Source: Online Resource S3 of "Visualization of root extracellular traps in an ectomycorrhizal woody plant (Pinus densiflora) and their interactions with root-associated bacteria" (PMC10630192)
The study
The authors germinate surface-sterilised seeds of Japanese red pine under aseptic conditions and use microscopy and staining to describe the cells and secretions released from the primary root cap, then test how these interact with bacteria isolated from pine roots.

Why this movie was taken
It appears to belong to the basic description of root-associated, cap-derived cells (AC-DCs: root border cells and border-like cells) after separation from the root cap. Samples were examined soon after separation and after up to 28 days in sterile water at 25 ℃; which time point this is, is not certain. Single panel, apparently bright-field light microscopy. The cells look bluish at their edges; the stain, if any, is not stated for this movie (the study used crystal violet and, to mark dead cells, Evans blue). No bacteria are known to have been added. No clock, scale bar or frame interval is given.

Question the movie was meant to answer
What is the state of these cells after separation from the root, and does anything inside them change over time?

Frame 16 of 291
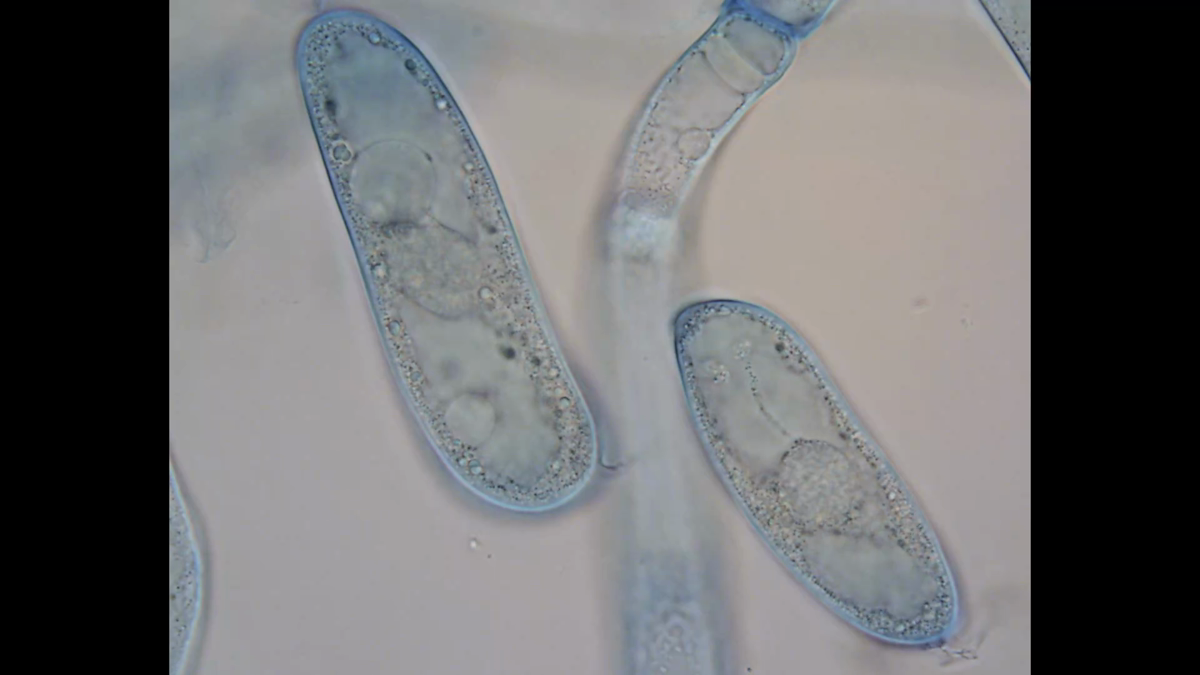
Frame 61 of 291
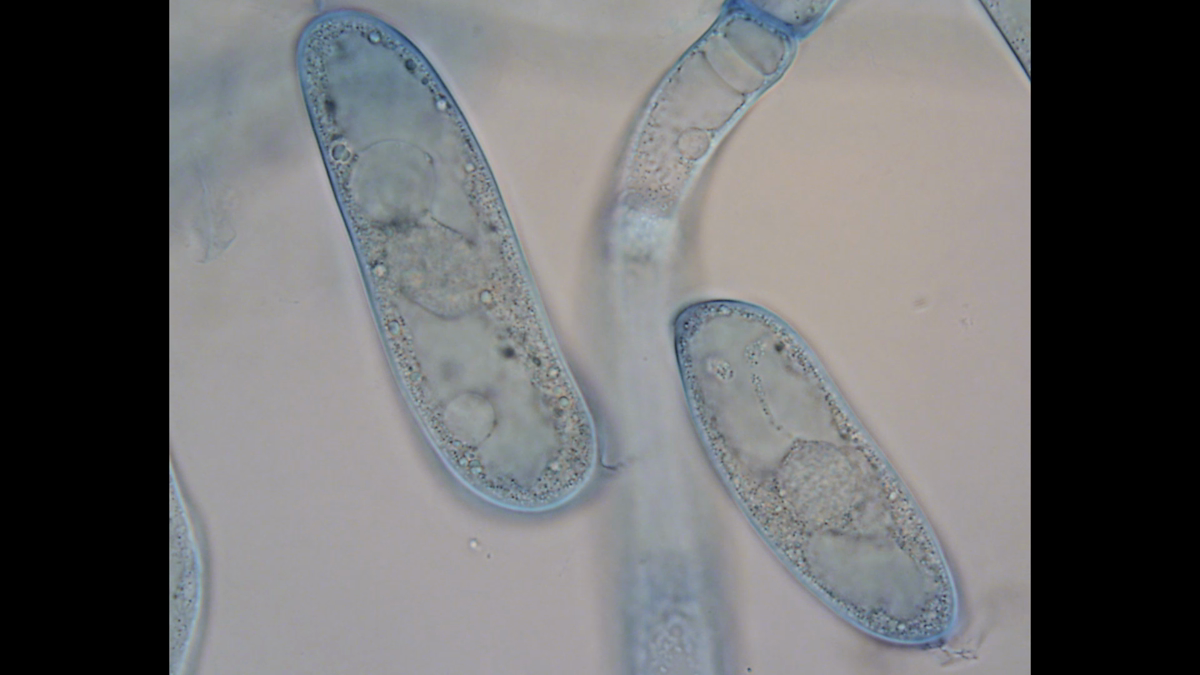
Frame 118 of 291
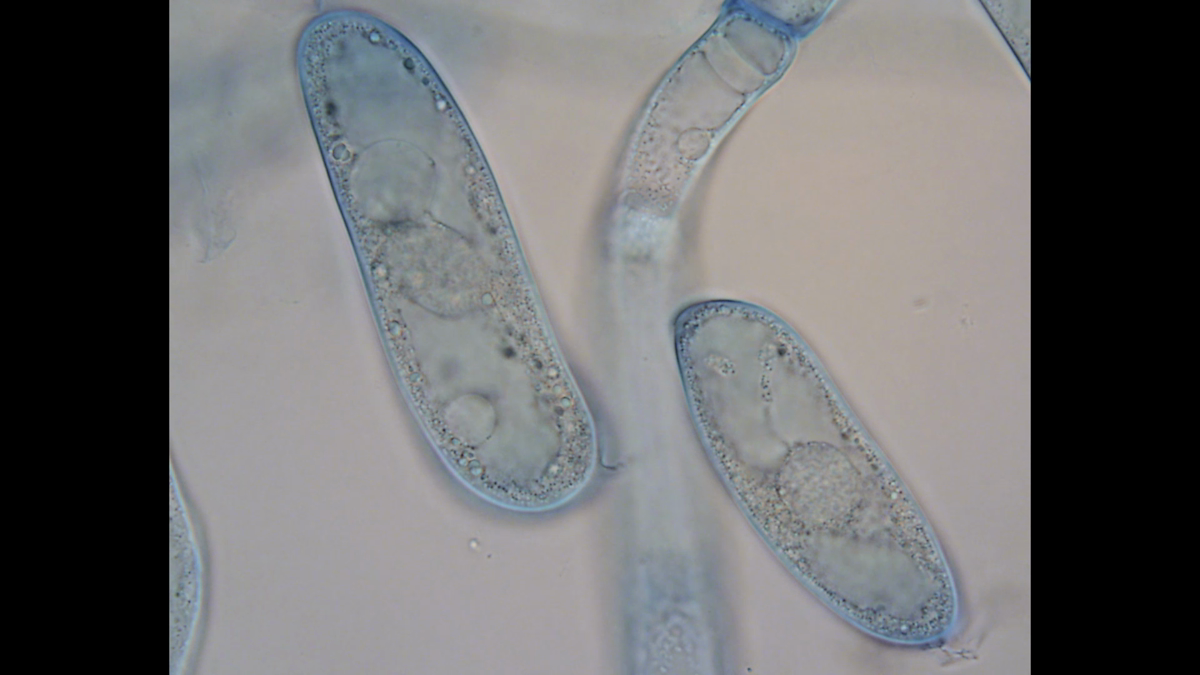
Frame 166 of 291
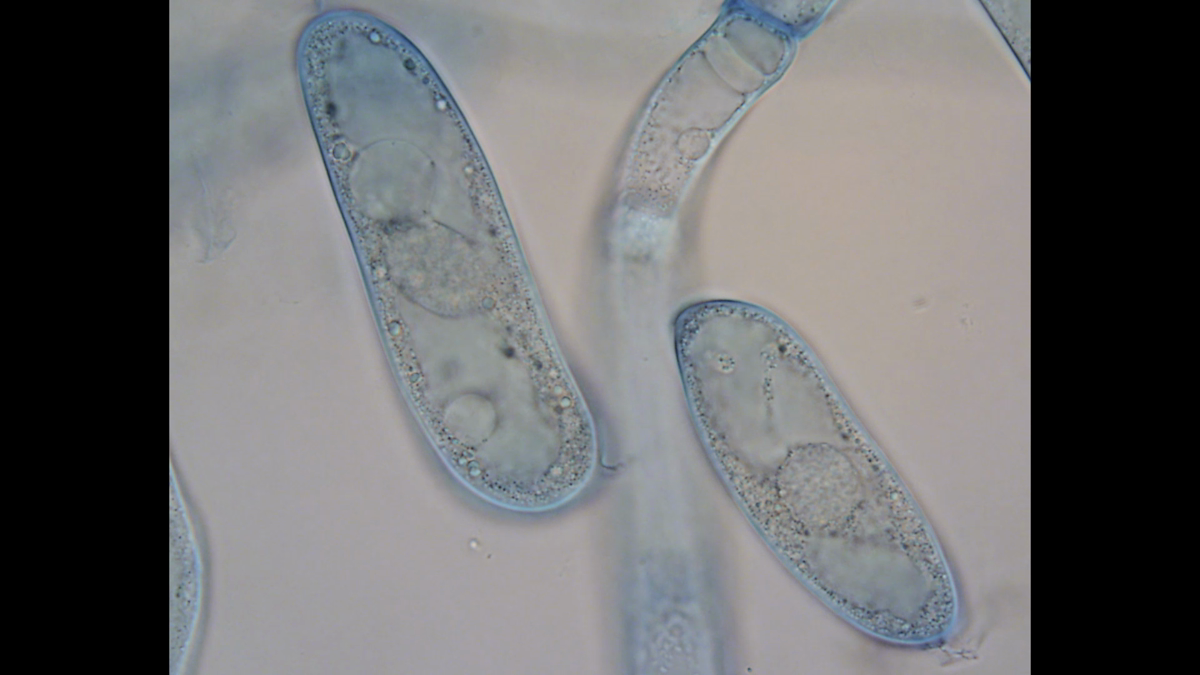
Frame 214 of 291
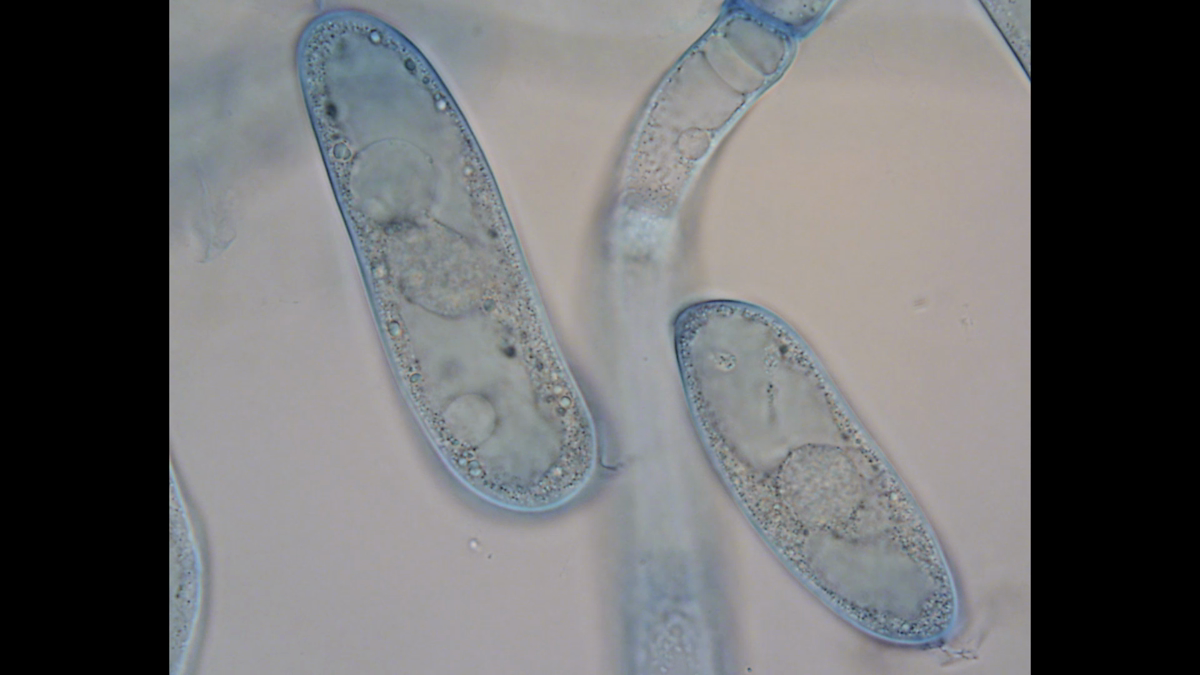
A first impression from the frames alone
A transvacuolar strand swings to a new site, its granules regroup on its far half, and its nuclear half is lost from focus. Seen: the beaded strand swings sideways while the wall stays fixed, and its far end comes to lie beside the dark peripheral body by about frame 118. Its granules change from an even string to a double row on the far half, then a short file, then a compact clump. The nuclear half becomes bare and faint. Known: actin and myosin remodel such strands in living plant cells, and a tensioned membrane tube can pearl into swellings. Inference: a shed cap cell may still spend energy rearranging its vacuolar cytoplasm. The bead-rich and bare halves could reflect one-way transport, pearling, or tilt out of focus. A strand being dismantled in a declining cell would look similar.

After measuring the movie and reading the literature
A cytoplasmic strand pivots and partly blurs
In one living cell freshly shed from a pine root tip, a granule-bearing thread of cytoplasm pivoted across the vacuole and its half nearest the nucleus blurred, most simply by tilting during ordinary streaming, with no sign of granules being steadily shipped to one end while it was in focus.

What is missing comes first. There is no z-stack, marker, poisoned cell, clock or scale, so neither the tilt of this strand nor its motor can be proven. The swing is one event: 1 of 2 visible strands in this movie, and 0 of 2 comparable movies, which are focused on the cortex and test it weakly.

Vacuolated plant cells carry cytoplasm across the vacuole in strands that continually move. Here, with the field still to 0.1 px, one strand pivots about its middle: the far part goes right and the nuclear part left by about frame 130. Its end comes beside the dark peripheral body. Granules go from single file to paired rows to a clump. The first reader described this correctly.

Why does the nuclear half become bare and faint? Its width at row 430 doubles, from 2.2 to 4.2-4.6 px by frames 170-196, while debris and cortex keep their sharpness and the other cell's strand shows no steady widening. Granule features blur in place at about frames 105-115. After granule peaks fall, the half is still as dark per row as before, until about frame 194. So granules losing focus explains the bareness better than granules leaving.

Two controls went against my first argument. Blurring the early strand makes it wide but shallow, whereas the real one is wide and deep, so blur alone is not enough: a more end-on view, real optical defocus or true thickening is needed. And after about frame 220 the fits near the nucleus match empty vacuole, so they say nothing on detachment. I keep tilt as most likely (about 70%) and raise material remodelling or detachment to about 17%.

Sustained one-way transport is not supported: displacement in focus is small and reverses, and imposed drifts were recovered. But correlation on the far half is low, and blurred features on the nuclear half do move outward around frames 141-245.

The cell was probably alive: cytoplasm rearranges in both free cells while the septate neighbour stays static. The authors caption the movie as cytoplasmic streaming immediately after detachment and report vigorous streaming then and at 7 days. Fig. 2 and Fig. S1 show viability but not the strand.

Strands as transient, mobile, actin-dependent carriers are already described in PMC4411111. What is new is only the example. The observation is real and ordinary; the interpretation of continued activity is the authors' own, and its transport and pearling readings lack support.

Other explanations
1. Strand remodels materially: thickens, then detaches or retracts toward the far end, with real granule gathering: about 17%. For: wide-and-deep nuclear half, blurred features moving outward at about 0.25-0.3 px/frame around frames 141-245, darkness on the nuclear half lower after frame 220 and higher on the far half. Against: no end or recoil resolved; late fits are at the noise floor.
2. Sustained one-way transport: about 4%. In focus, displacement is mostly within 0.12 px/frame and reverses, though correlations are low on the far half (0.29-0.5 before frame 160), so weak flow there is poorly tested. Synthetic drifts of 0.25, -0.25 and 0.1 px/frame were recovered.
3. Pearling: about 2%. Beads become two side-by-side rows and look like organelles; membrane was not imaged.
4. Passive or Brownian motion in a declining cell: about 5%. Surrounding cytoplasm rearranges and authors describe streaming, but there is no dead-cell movie.
5. Stage or focus drift: about 2%.

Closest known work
Nearest: PMC4411111 (opened, passages), Arabidopsis: strands, sheets and bulbs are transient, highly mobile, bounded by tonoplast, thought to distribute organelles, and actin-dependent. Same: strand remodelling. Differs: not a shed cap cell, not pine. It cites four-dimensional strand imaging in tobacco BY-2 cells (Ruthardt 2005), not opened.
PMC3466136 (opened, passages): lace plant; more strands and organelle movement along them in early programmed death. Differs: leaf death programme.
PMC1190192 (opened, passages): tobacco strands running from nuclear region to periphery, and large membrane surfaces. Differs: architecture rather than this motion.
PMC10630192 (source, opened): streaming in these cells, strand not described.
PMC2504477: abstract only.
Left as new: only the example, one strand in one freshly shed pine cap cell.

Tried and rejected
Rejected: stage drift, global focus change and duplicate frames as causes. Withdrawn after control: 'integrated contrast conserved, therefore tilt', because plain blur lowers the fitted area; and late loss of contrast as evidence of detachment, because late row-430 fits match empty vacuole. Failed tracker: row minima jumped to neighbouring structures at rows 360, 375, 435 and 445. Paths and fit starts were hand-seeded. The one-way flow search found nothing sustained while in focus but is weak on the far half. No physical speeds or sizes can be given.

